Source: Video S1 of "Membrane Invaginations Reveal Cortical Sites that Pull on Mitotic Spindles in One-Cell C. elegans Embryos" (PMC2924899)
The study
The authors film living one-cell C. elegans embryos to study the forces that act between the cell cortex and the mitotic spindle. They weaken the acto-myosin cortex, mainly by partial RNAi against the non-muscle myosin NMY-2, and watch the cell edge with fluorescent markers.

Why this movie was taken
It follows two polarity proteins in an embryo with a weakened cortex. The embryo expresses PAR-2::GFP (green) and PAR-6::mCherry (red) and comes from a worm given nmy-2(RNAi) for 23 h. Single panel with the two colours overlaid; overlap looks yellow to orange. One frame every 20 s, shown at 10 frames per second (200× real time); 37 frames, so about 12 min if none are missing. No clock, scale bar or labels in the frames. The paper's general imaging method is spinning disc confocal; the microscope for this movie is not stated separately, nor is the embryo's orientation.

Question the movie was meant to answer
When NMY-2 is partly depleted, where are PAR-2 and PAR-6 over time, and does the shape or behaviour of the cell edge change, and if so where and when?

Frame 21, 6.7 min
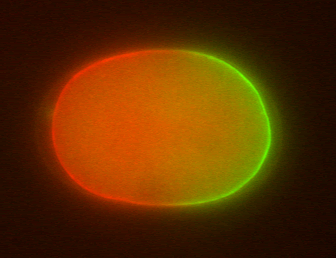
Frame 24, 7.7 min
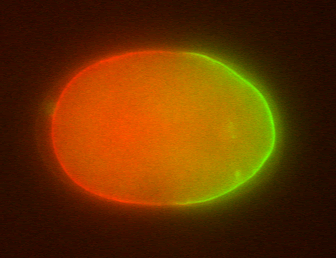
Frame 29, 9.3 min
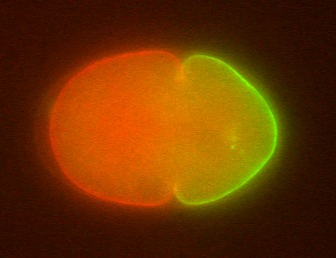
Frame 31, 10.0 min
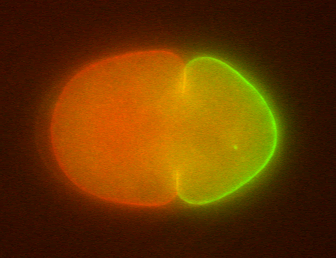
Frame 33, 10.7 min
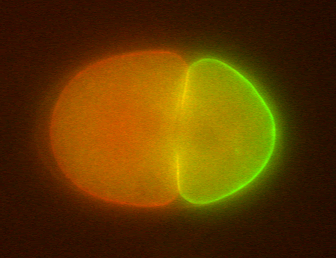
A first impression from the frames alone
One cortical site produces repeated PAR-2 structures over more than a minute, possibly two strands at once. Frames: a spot lies inside this flank at 7.7 min, a spike with a dot beside it (almost a fork) at 8.0, a notched spike plus a line of dots not quite collinear with it at 8.3, a faint detached streak at 8.7 and a new dot at 9.0 min. All lie close to the same cortical position. Inference: this could be a cluster of force generators, a lasting weak spot, or one tube that breaks into beads and is pulled again. A forked base would mean two neighbouring microtubules pulling. The 20 s interval cannot separate one long event from several short ones.

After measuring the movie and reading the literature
Repeated membrane tubes on one cortical patch
In one worm embryo with a weakened cell cortex, PAR-2-coated membrane spikes and dots appeared in five successive frames, 20 s apart, along one few-micrometre patch of the rear edge; they are probably the known tubes pulled toward the spindle, and whether the patch is truly reused cannot be told.

When the myosin cortex of a one-cell worm embryo is weakened, the spindle's pull draws thin membrane tubes inward. The first reader asked whether one site on the posterior flank works repeatedly between 7.7 and 9.0 min, perhaps with two strands.

What cannot be tested comes first. Frames are 20 s apart, and there is no tubulin, GPR-1/2, LIN-5 or myosin signal, so cause and continuity are out of reach. The recurrence test that could be run is indecisive.

The structures are real: all five frames 24-28 carry one. A detector blank in frames 13-22 finds spots of 7-28 SD in four of them; the fifth, frame 25, shows a plain spike. The opposite flank has one weak spot. They are green only.

"Same site" means a patch of 22-31 px (about 5-7 um; scale inferred). In one frame of five, spike and dots clearly have separate roots, 12-15 px apart; in frame 25 they are only 6-8 px apart, and frames 27-28 fall between. Two neighbouring strands are likelier than a fork, on thin evidence. The line joining dots and streak to the spindle pole (rms 1.9 px) was fitted to chosen points, and the frame 26 spike points 13 degrees off.

Clustering beyond chance is not shown. Pooled into three events with one elsewhere, P is 0.07-0.33; only if every frame were independent is it 0.001-0.03. The patch was picked after viewing and lies nearer the pole (45 v 50 px).

In Video S2 one posterior site carries a deep signal in every frame for 48 s, drifting 11 px; a hand-over between tubes could do this. Three of its four multi-frame events start within 7 px (P 0.02, post hoc), but with all nine P is 0.10-0.34. In Video S3 one notch stays lit in eight of eight frames, while other strands vanish in seconds. So long occupation of a patch was seen at one hand-picked site in each of two other embryos, and is not the rule.

The paper describes these tubes, their PAR-2, their aim at the centrosome, several at once, and regrowth. I found no analysis of reuse or spacing; its Methods assume uniform placement. Its 25 s maximum lifetime is shorter than the S2 occupancy, a mismatch worth checking. The nearest other paper opened uses invaginations as a force read-out along the axis.

Verdict: observation confirmed, a known phenomenon; two strands likely, fork not excluded, reuse of a site undecided. Sub-second imaging with GPR-1/2 or LIN-5 would settle it.

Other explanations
What they are: (1) vesicles or endocytic pieces, 10%, chiefly for the f24 and f28 dots; the paper failed to find EEA-1 on invaginations. (2) Static fold drifting through focus, under 5%: root, shape and beads change every frame, and timing fits anaphase. (3) Imaging or compression artefact, under 2%: the detector is blank in f13-22. Why they cluster (shares of one cause): (a) separate short pulls on the favoured side, 55%. For: 42 posterior events per embryo in the paper's text, 57.8 in Fig 3. If neighbouring frames are pooled to 3 flank events plus the f23 event elsewhere, P = 0.07-0.33; only with every frame counted as independent is P = 0.001-0.03, and the patch was picked after viewing. (b) One or two long-lived or handed-over tubes, 30%. For: S2 site, 48 s. Against: tabulated lifetimes. (c) Lasting weak spot or force-generator cluster that is re-pulled, 15%. For: S2 stubs, P = 0.02 post hoc. Against: P = 0.10-0.34 with all S2 events; the f23 strand elsewhere did not recur. Shape: a forked single tube, about 25%: f25 allows it (nub 6-8 px from the spike), f26 does not favour it; a single strand with unrelated dots, about 15%.

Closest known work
Nearest, opened: PMC2924899 (source). Same: the movie, PAR-2-coated tubes, several at once, regrowth. Left as new: only that a patch stays occupied over five 20 s frames, with two roots about 3 um apart in one frame, and a 48 s site in S2. PMC6214656 (Fielmich 2018; opened, read only around 'invagination' and 'cluster'): same invaginations used as read-out and plotted along the AP axis; the passages seen do not test reuse. Abstract only: PMC6037482 (Okumura 2018, NuMA-dynein clusters pull in human cells) and PMC4978527 (microtubule-dependent invagination to the centrosome in ascidian epidermis). Eight searches cannot exclude other reports.

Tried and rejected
Same point reused: roots spread over 22-31 px. Depth kymograph of the main movie lights both flanks before anaphase because the outline is smoothed; replaced by a check. First S3 segmentation failed; redone in a check, where arcs beyond about 100 px are the neighbouring embryo. Perimeters in a check are inflated by jitter. First chance test used too narrow a span; redone in a check. Automatic S2 recurrence test (28 events, P from below 0.001 to 0.80 by subset and arc length) is invalid: most events are a static rim corner at arc -55 to -95, lit before anaphase too; redone without it in a check.

